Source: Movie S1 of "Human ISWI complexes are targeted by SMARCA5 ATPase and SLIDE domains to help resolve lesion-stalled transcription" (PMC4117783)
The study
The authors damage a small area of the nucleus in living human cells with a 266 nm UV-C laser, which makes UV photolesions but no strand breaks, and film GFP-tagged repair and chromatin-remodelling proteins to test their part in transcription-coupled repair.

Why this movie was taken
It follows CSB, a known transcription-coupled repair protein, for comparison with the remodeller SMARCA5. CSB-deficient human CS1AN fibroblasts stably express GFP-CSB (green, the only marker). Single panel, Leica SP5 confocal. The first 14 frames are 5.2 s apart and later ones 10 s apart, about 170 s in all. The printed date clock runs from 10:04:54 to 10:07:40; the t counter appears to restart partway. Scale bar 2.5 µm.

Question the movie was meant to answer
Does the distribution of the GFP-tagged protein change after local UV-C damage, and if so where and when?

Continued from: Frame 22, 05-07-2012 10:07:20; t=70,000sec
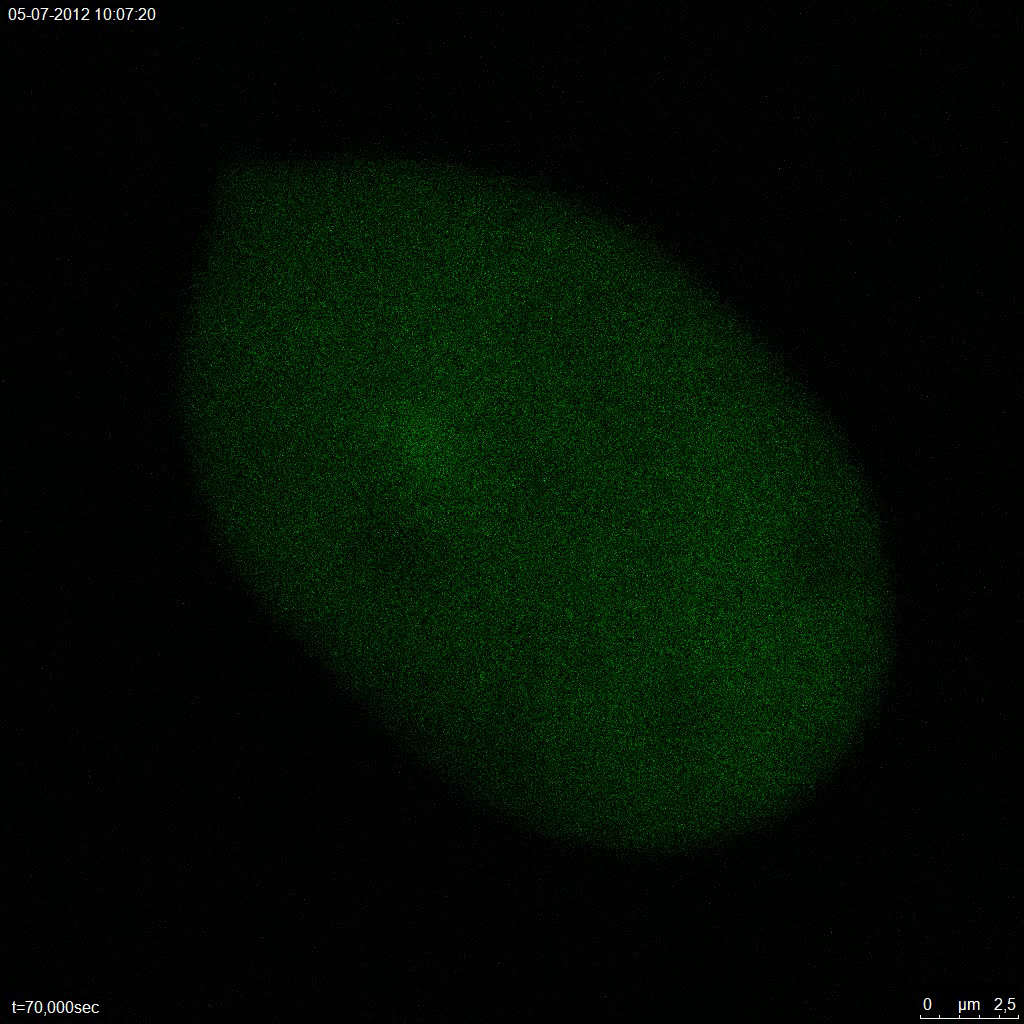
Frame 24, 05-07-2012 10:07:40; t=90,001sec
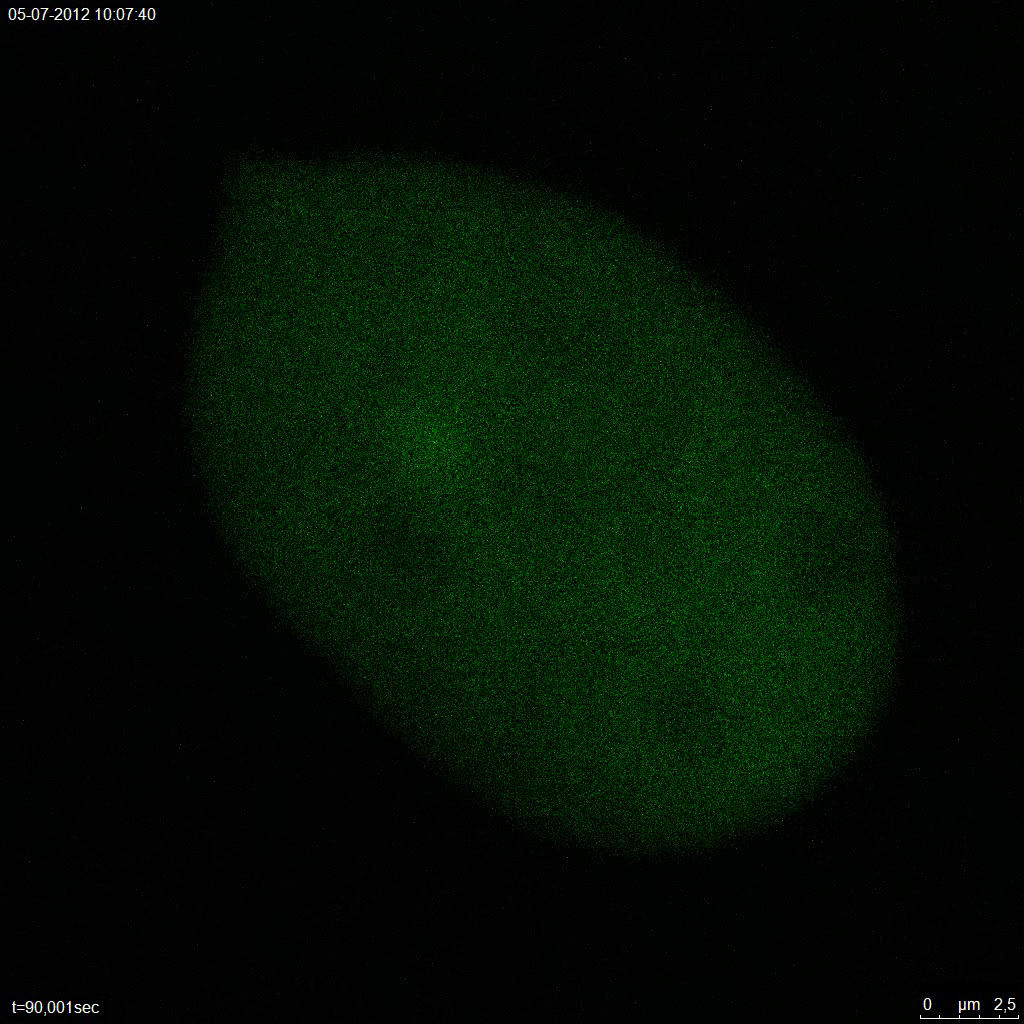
CSB is still concentrated at the damaged site when the movie ends, about 140 s after the clear focus formed. The focus still stands out at 10:07:30 and 10:07:40, with its centre about 55–65% above the surroundings, so the fainter look at 10:07:20 was not the start of CSB release. The whole nucleus drifts by another 0.15 µm or so and carries the focus with it. The probable nucleolus nearest the rounded end is now hard to see, while the other two remain, which fits a slight tilt of that end relative to the focal plane.

The movie therefore shows CSB gathering in one patch within seconds, easing outward from its centre over about half a minute, and then holding steady. Stalled polymerases probably keep offering binding sites, filled from the nucleoplasmic pool. The recording ends before any clear loss of CSB from the site as a whole, so it cannot tell when repair finishes. With polymerase unlabelled and no transcription-inhibited control, it cannot show that retention depends on transcription.

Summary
CSB is a mobile nuclear ATPase that, in other work, binds longer to RNA polymerase II stalled at UV lesions and starts transcription-coupled repair [PMC7192910]. The file is almost certainly Movie S1, because the paper's other movie shows the ring-like redistribution described for SMARCA5. GFP-CSB began almost evenly spread through the fibroblast nucleus, apart from three dimmer bodies, probably nucleoli (10:04:54). A small patch about 25% richer in CSB at 10:05:11 became a clear focus by 10:05:17, about 1.5 µm wide at half height and with its centre about 90% above its surroundings, in nucleoplasm near the mid-side nucleolus. CSB then redistributed slightly within the site: over about 30 s the centre fell to about 60% above the surroundings, the flanks gained and the width reached about 2 µm, while the total excess stayed about the same. This broader distribution held until 10:07:40. The excess was only about 1% of the nuclear signal in the section, so the free pool stayed abundant. Binding and release were probably balanced at a limited number of sites. By the end, both nuclear ends and the focus had shifted about 0.4–0.5 µm the same way. The focus moved with the nucleus, suggesting that the binding sites belong to chromatin.

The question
Yes. CSB redistributes to one nucleoplasmic patch, first detectable at 10:05:11 and clear from 10:05:17, and remains there through 10:07:40. The comparison of 10:04:54 with 10:05:17 shows the change; 10:05:17 with 10:05:58 shows the centre easing and the focus widening; 10:06:50 and 10:07:40 show retention. The movie answers whether and where clearly. Timing is good to a few seconds at best: the counter restart at 10:05:11 probably marks irradiation, but the UV-C pulse and its target are unmarked, and calling the patch the damage site rests on the experimental design. It cannot show transcription dependence, the binding partner or completed repair. A single cell without an unirradiated control also cannot establish typical behaviour.

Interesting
1. Total CSB at the site levels off within about 10 s although much free CSB remains. Binding sites, rather than supply, may limit accumulation. Confidence is good for the steady total, low for its cause. Varying UV dose and GFP-CSB level would test this, and photobleaching the focus would separate stable binding from exchange.

2. CSB peaks at the centre at once, then eases outward without forming a hollow. In the paper's SMARCA5 movie, the remodeller builds up more slowly, spreads further and leaves a depleted core. CSB may largely follow lesion density while damaged chromatin loosens, or may partly leave the densest damage. Confidence is moderate for the spreading, since nuclear edges stayed sharp but a small focal change is possible, and low for the explanation. Both proteins and a chromatin marker imaged in the same cell, with and without transcription inhibition, would test it.

3. CSB is only about a quarter to a third lower in the probable nucleoli, and out-of-focus nucleoplasm could contribute. In another study, GFP-CSB in CS1AN cells was enriched in nucleoli, and CSB was linked to RNA polymerase I there [PMC6269539], so the low level here is unexpected if these are nucleoli. Confidence is low. A nucleolar marker, z-stacks and UV aimed at a nucleolus, with and without polymerase I inhibition, would test it.

